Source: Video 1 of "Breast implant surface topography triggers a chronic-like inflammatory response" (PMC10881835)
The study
The authors compare immune responses to microtextured and macrotextured breast implants, using fluid collected around patients' implants and human peripheral blood mononuclear cells (PBMCs) from healthy donors cultured on silicone (PDMS) replicas of the implant surfaces.

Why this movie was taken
It is part of the live imaging of where PBMCs go on the replicas. Here cells are on a macrotextured replica, whose surface has roughly cubic cavities of 100 to 400 µm. The surface was incubated with Staphylococcus epidermidis for 24 h, then the bacterial medium was replaced by the PBMC solution. Single panel: overlay of phase contrast with fluorescence from pre-loaded live-cell dyes, monocytes green and lymphocytes red. No separate label for bacteria is described. 20× air objective, 37 °C; several vertical planes were captured, but which is shown is not stated. One frame every 10 min; 91 frames make about 15 h, matching the related figure, although the methods say up to 5 h. No printed clock or scale bar.

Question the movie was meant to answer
How are lymphocytes and monocytes distributed on this surface, and how do they move over time, when bacteria are present?

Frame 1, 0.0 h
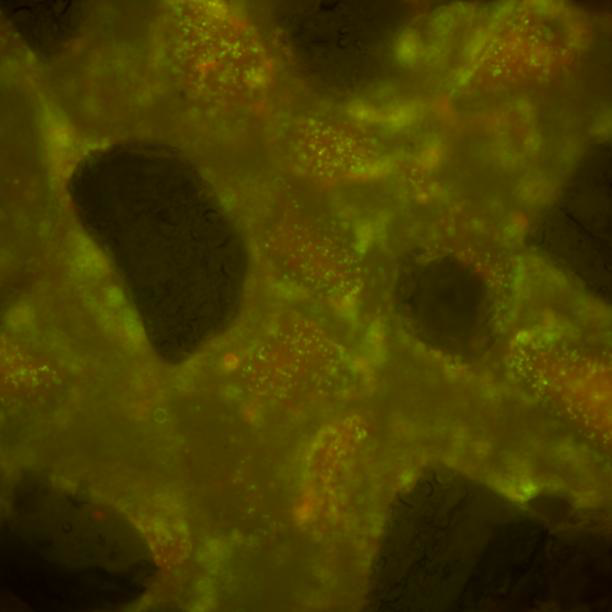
Freshly added human immune cells are settling over silicone already exposed to bacteria, and they appear to have collected unevenly from the start. Clusters of labelled points, probably individual cells, lie in discrete patches where monocytes and lymphocytes are mixed, without obvious segregation. Broader hazy signal between the patches probably comes from cells at other depths, so cell numbers cannot be compared reliably across the relief. The sharply bounded dark areas hold almost no labelled cells. They may be cavities whose floors lie outside this plane, raised silicone or trapped air, and one image cannot decide between these.

Non-adherent PBMCs first sink under gravity, so hollows can gather them before any active migration. In other settings, monocytes adhere, crawl and engulf bacteria, while lymphocytes are smaller and often attach less firmly unless activated. S. epidermidis readily forms biofilm on silicone, and its wall components and secreted peptides can activate monocytes and attract leukocytes. The bacteria carry no described label here, so neither their location nor a biofilm can be identified.

The experiment therefore asks whether cells stay where the topography deposited them, or redistribute and cluster, and whether monocytes and lymphocytes do so differently. This frame gives the starting distribution only; movement, activation and phagocytosis remain untested.

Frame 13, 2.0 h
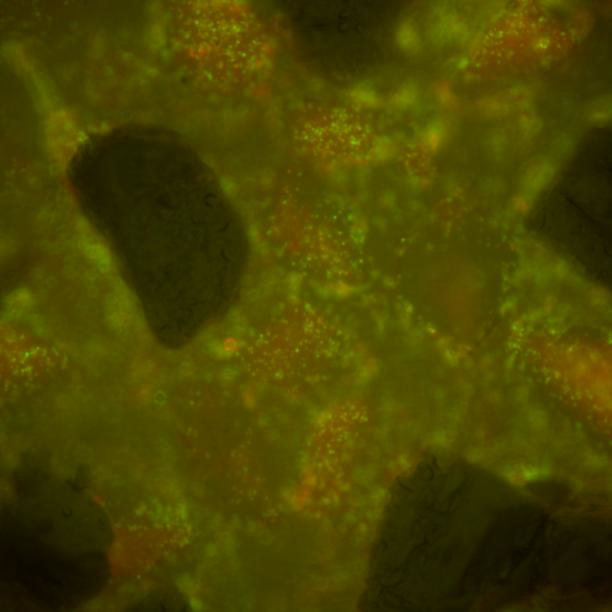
Medium is probably replacing air trapped in the silicone relief, opening new space to the immune cells. The smaller enclosed dark area shrinks gradually, collapses toward one side from about 0.8 h and is gone by 1.5 h, as expected of a dissolving bubble, whose internal pressure rises as it gets smaller. The dark area at the lower left also retreats, mostly after 1 h, while the large elongated one persists. At least the small one was most likely air, neither raised silicone nor an out-of-focus floor.

Lymphocyte-dye signal appears in both spaces as the air leaves. It is a diffuse haze in the small one, with monocyte-labelled points along its border. At the lower left, a lymphocyte-rich mass touching the air edge follows it and doubles in length. The edge may drag cells with it, or retreating air may unmask cells already there.

The other patches keep their places, but the cells inside them do not keep still. Their arrangement is largely reshuffled every 10 minutes, far more than fixed flecks on the silicone change. Crawling, rolling in gentle currents and continued settling are all possible; a small focus drift adds to it. Individual cells cannot be followed, so directed migration and any response to bacteria remain untested.

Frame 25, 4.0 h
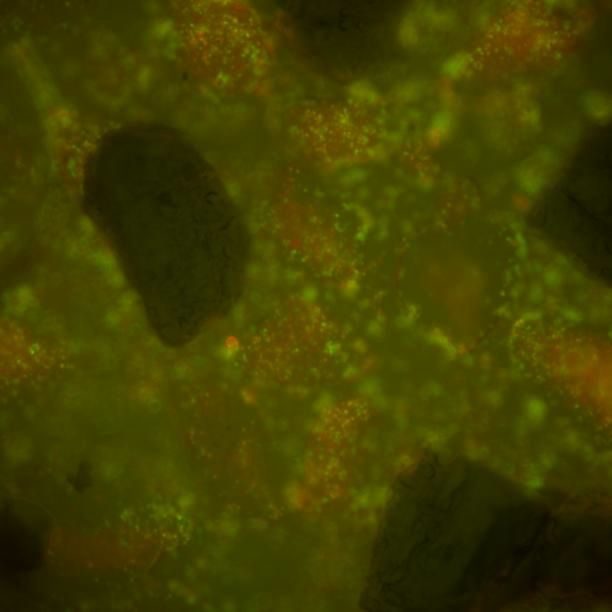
Monocytes are gathering into small aggregates in places, while most lymphocyte-rich patches stay where they were first deposited. Beside a central patch, monocyte-labelled material lengthens into a short curved string between about 3.3 and 4 h, changing shape every 10 minutes; at the edge of the patch below, scattered points draw together into one clump. Neighbouring points remain sharp, so focus drift alone does not explain this. Many single points remain, so aggregation is partial. Adherent monocytes probably crawl short distances and stick to one another, as activated monocytes do elsewhere. Bacterial products could promote this, but no bacteria are identifiable.

The lower-left air keeps retreating into the corner, and a lymphocyte-rich band goes with it: one end stays in place while the other stays against the air edge, so the band nearly doubles in length. This is the clearest change in lymphocyte distribution so far. Cells are probably drawn along by the moving edge or sink in behind it, although unmasking of cells already there remains possible. The band is hazy, so its cells lie out of focus and cannot be counted. The elongated pocket begins to recede at its upper-left end, so it too may be air.

Within patches, cells still rearrange from one image to the next, somewhat less than before.

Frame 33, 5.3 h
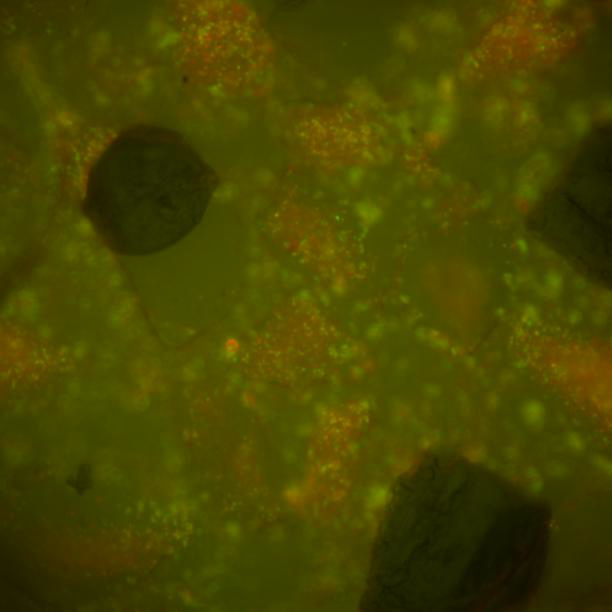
Air trapped in the relief gives way to medium, and the space it leaves is almost free of immune cells. The elongated pocket keeps nearly its whole area until 4.3 h, loses more than a quarter of it from its lower end within the next 10 minutes, then recedes slowly behind a smooth curved front. That fits a liquid–air edge pinned on the silicone that suddenly slips, and it confirms that this pocket was air. The lower-left remnant clears by 4.5 h. The upper pocket and the right part of the lower-right one vanish together between 4.8 and 5.0 h, too abruptly for slow dissolution, so air probably slipped or escaped, perhaps after a shared disturbance.

Air probably kept cells out while the others settled. Nearly an hour after the slip, only a few faint points lie near the tip of the cleared space, so neighbouring monocytes and lymphocytes have not visibly migrated in. The other patches stay in place, while the cells within them still rearrange.

A monocyte string beside a central patch draws in to a compact blob, as continued aggregation would produce. Sharp points of both dyes lose contrast by roughly a fifth, which suggests a slight focus change, but overall monocyte signal within patches also falls while lymphocyte signal does not. Any bacterial influence remains unresolved.

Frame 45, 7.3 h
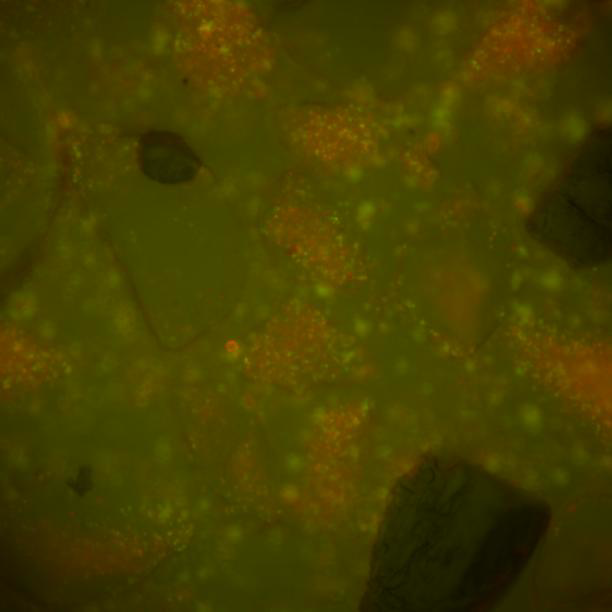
Lymphocyte-rich patches remain where they were deposited, while the monocyte signal fades both within and between them, so the patches now look more dominated by lymphocyte dye. Many sharp monocyte points along the rims are lost or blurred, and the hazy monocyte spots between patches become fewer. Lymphocyte signal in the patches holds or rises slightly and the background does not dim, so a general loss of light does not explain the monocyte decline. Monocyte death, dye leakage, faster bleaching or movement out of this plane could, and departure is not shown.

The trapped air withdraws slowly until about 6.5 h, then its left edge releases and it shrinks rapidly toward its still-pinned upper-right end, as expected of a dissolving bubble. Part of the mixed cluster beside it clings to the retreating edge and is drawn out behind it, leaving a thin trail of points in the newly wetted margin. The moving edge thus carries labelled material passively, which looks like migration but needs none. The space opened nearly three hours ago holds only sparse, faint points, strengthening the case that few cells migrate in. The other large dark areas barely change, and bacterial influence remains undetectable.

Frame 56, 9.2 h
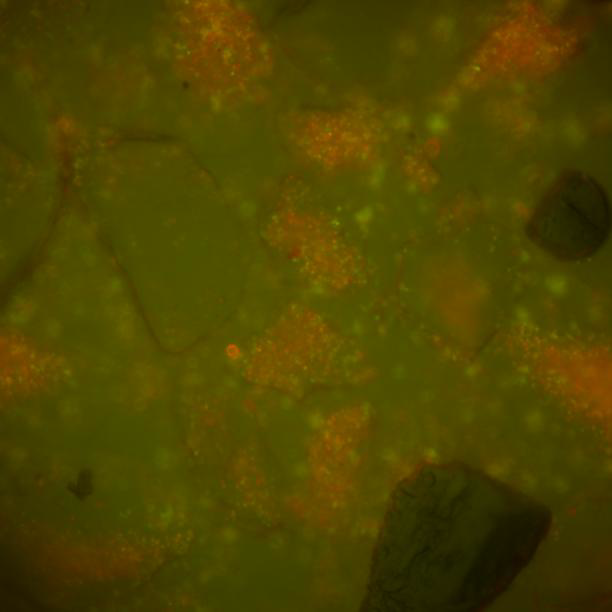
The lymphocyte-rich patches hold the positions where they were deposited, with no spreading or merging, but their lymphocyte signal strengthens relative to the surroundings. Faint lines in the silicone now run along several patch edges, which fits cells confined in hollows of the relief. More lymphocytes may have sunk into view, the focus may have shifted, or fewer cells and less haze may lie in the way. The patches are also calmer than in the first hours: much of their point pattern now persists from one image to the next, so cells inside them are moving less.

The monocyte signal between patches weakens further, with fewer hazy spots, although a few bright ones persist beside the central patch. Within the patches it has almost stopped falling. The opposite trend in the lymphocyte dye makes general light or focus loss a less likely explanation. Dye loss, monocyte death or movement to another depth remain possible.

The shrinking air pocket is gone by 7.7 h, and its former site shows no dense cell layer. The adjoining space, wetted since about 4.5 h, still holds only sparse, faint points, so recruitment from neighbouring patches remains minimal. The pocket at the right edge recedes mainly after 8.3 h and rounds up by 9.2 h, as surface tension would make a partly unpinned bubble do, so it too is air. The lower-right pocket barely changes. No bacterial effect can be identified.

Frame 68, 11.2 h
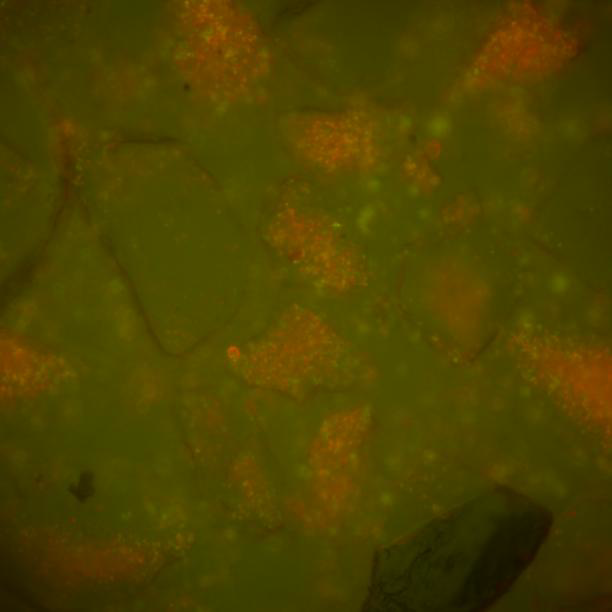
The lymphocyte-rich patches stay where they were deposited, even as the last large air pockets give way to medium beside them. The right-hand pocket shrinks as a nearly round bubble, fastest toward the end, and is gone by 10.3 h. This is what dissolution predicts, because surface tension raises the internal pressure as the radius falls. A few labelled points ride inward on its edge and are left together where it disappears, so cells or labelled debris can be moved here without crawling. Its former site otherwise exposes only a faint surface line, with no cell layer. The lower-right pocket, previously stable, retreats from its upper-left side after about 9.8 h while its right corner stays pinned, so it too is most likely air. Sparse mixed points lie in the space it leaves; they were probably unmasked or carried in, and nothing shows cells converging from neighbouring patches.

Within patches, most points now keep their arrangement from one image to the next, so local movement continues to slow. Monocyte signal between patches dims further and points within patches fade slightly, though a few bright ones persist. Lymphocyte signal does not fade with it. Dye loss, death and a slight focus shift remain possible, and no bacterial effect can be identified.

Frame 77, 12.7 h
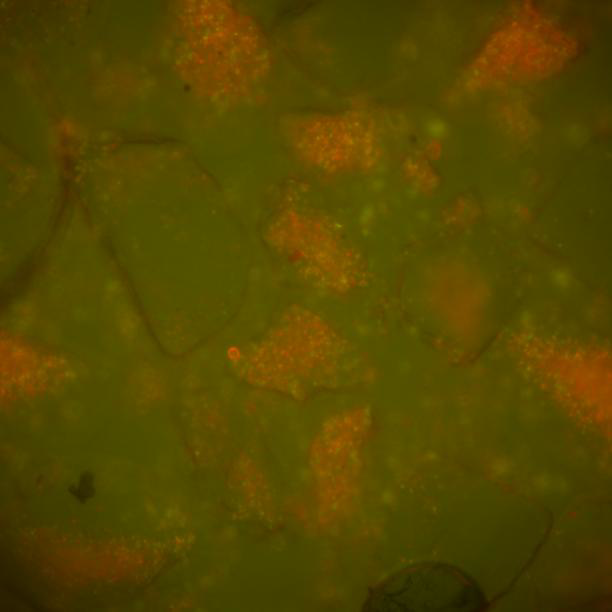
The last large air pocket lets go of its right-hand corner between 11.8 and 12.0 h and snaps back to a rounded cap, which then shrinks slowly. This matches surface tension pulling in an air–liquid edge once it slips off a pinning feature. A thin curved line stays where the corner was held, so the edge was probably caught on a ridge or cavity rim in the silicone. The pocket's retreat confirms that it was air.

The freshly wetted space is almost empty of labelled cells, and the lymphocyte-rich patch and the sparse mixed points nearby do not advance into it over the next 40 minutes or so. The other patches also keep their places and outlines, as expected if cells remain where they settled. Inside them the point pattern largely persists between images, so most cells now move little even locally.

Lymphocyte signal in the patches rises slightly, even allowing for an overall brightening. Monocyte signal between patches is slightly weaker, but it fluctuates from frame to frame, so further monocyte loss cannot be claimed. No bacterial effect is identifiable.

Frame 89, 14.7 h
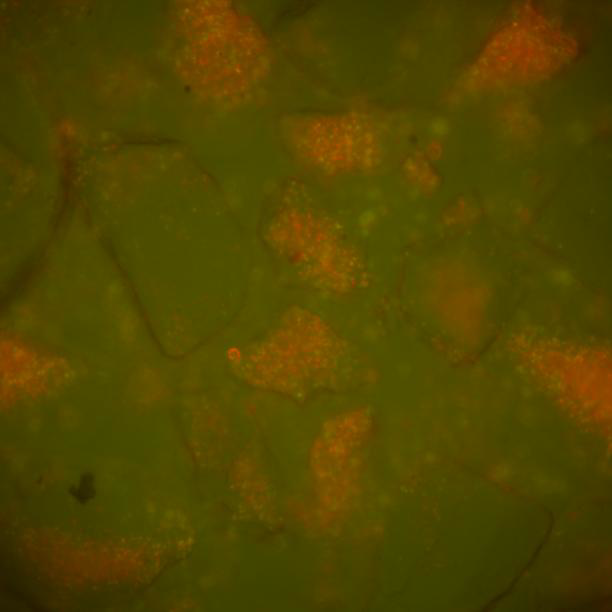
The last visible air pocket finishes receding, so medium now appears to cover the whole visible relief, yet the immune cells still do not spread into the space. The rounded cap shrinks steadily from 12.7 h, is a sliver at the field's lower edge by 13.7 h and is gone by 14.0 h, through dissolution or slipping out of view. The line where its corner was pinned remains, supporting a fixed silicone feature. Nearby sparse points stay put, and no cells collect in the cleared area.

The lymphocyte-rich patches keep their places and outlines, and the points within them are the steadiest of the whole recording: most of the pattern survives even 30 minutes. In the first hours it was largely lost within 10. Cells have therefore almost stopped rearranging, through firm adhesion, crowding, inactivity or death, which these dyes cannot separate. Monocyte haze between patches is slightly fainter, within the earlier ambiguity of dye loss, death or focus.

Over nearly 15 h, settling and trapped air therefore explain the distribution better than recruitment. Air may also have kept bacteria off some surfaces, but unlabelled bacteria and no bacteria-free comparison here leave their effect untested.

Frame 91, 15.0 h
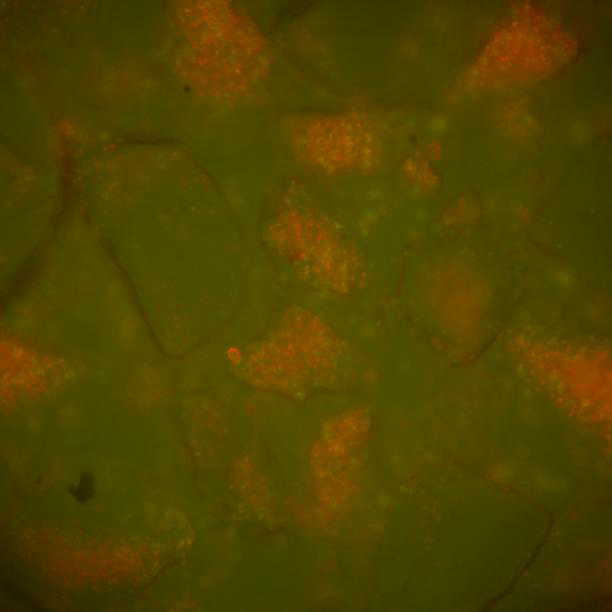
The immune cells end the recording where they began it, apart from those moved with the air edges: the lymphocyte-rich patches keep their outlines over these last 20 minutes, and no cells advance into the spaces vacated by air. The points within patches barely change their arrangement, in contrast to the constant reshuffling of the first hours. A hazy monocyte-dye spot beside the central patch is dimmer by 14.8 h and stays so, continuing a slow decline too small to separate from focus or dye loss.

The patches were already in place in the first frame, so settling into the relief remains an inference, and any earlier migration went unseen. Nor does staying put say what state the cells are in: they could be adherent, crowded within the relief, inactive or dying, and these dyes alone do not distinguish those states. Whether bacteria hold cells in place or change monocyte behaviour needs a bacteria-free comparison and a viability marker.

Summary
Human immune cells mostly remained in the patches where they were first seen, while trapped air slowly gave way to medium. At 0 h, lymphocytes and monocytes were mixed in discrete patches, probably formed as cells sank into the relief. Air kept other spaces closed. The smallest enclosed pocket cleared by 1.5 h, the lower-left one by 4.5 h, the upper one at 5.0 h, the elongated one between 4.3 and 7.7 h, the right-hand one by 10.3 h and the last by 14.0 h. Shrinking, rounding and sudden edge release fit bubbles pinned on silicone. Retreating edges drew some labelled cells or material with them.

Fixed patches did not mean still cells. In the first hours the points inside patches were reshuffled within 10 minutes; this slowed steadily until most of the pattern survived 30 minutes. Monocyte-labelled points formed some clumps and short strings around 4 h, then monocyte signal declined, within patches mainly by 7.3 h and between them for longer. Lymphocyte signal in the patches rose about 1.2 to 2.3-fold over 15 h. Spaces vacated late stayed nearly empty, so settling, early access and moving air edges explain the distribution better than sustained migration.

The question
The movie answers this partly. Both cell types share patchy deposits at 0 h. Lymphocyte signal stays concentrated there through 9.2, 12.7 and 15.0 h, with no visible net migration, except for a lymphocyte-rich band that extended with the lower-left air edge up to about 4.5 h. Monocytes are also scattered between patches and along borders, with short-range clustering near 4.0 h, before their signal weakens. It is unclear whether they left, died, changed depth or lost dye. Local movement within patches is brisk at first and nearly absent by the end. The spaces cleared late show few cells entering (9.2–15.0 h). Individual tracks cannot be followed, cavity depth is not established and bacteria are not identifiable. With no bacteria-free comparison, neither the distribution nor the slowing can be attributed to bacteria.

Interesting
1. Lymphocyte-dye haze occupies two early-cleared spaces, and at the lower left it follows the air edge, whereas later-cleared spaces stay sparse. Points also ride on the right-hand bubble until it vanishes near 10.3 h. Air–liquid edges may sort cells over texture; trapped air layers are known to keep cells off textured surfaces (PMC12508712). Transport by edges is fairly clear; how much it matters is not. Degas the replicas, or add cells before and after wetting, and image in three dimensions.

2. Cells inside patches slow greatly while the patches' lymphocyte signal rises, but the patches do not consistently shrink, so sideways compaction is not supported. Cells may pack into hollows from above, adhere or die, or clearing haze and focus may reveal more of them. The slowing is clear after about 4 h, when fixed marks are steady; earlier focus drift contributes. Track sparsely labelled cells through depth, with a viability marker.

3. Monocyte signal falls while lymphocyte signal rises, so general dimming is not the cause. Selective death is one possibility, since several staphylococcal phenol-soluble modulins can lyse monocytes (PMC4235685); faster dye loss or movement in depth are others. The opposite trends are well supported; their cause is unknown. Swap the dyes, add viability and bacterial labels, and compare bacteria-free replicas.

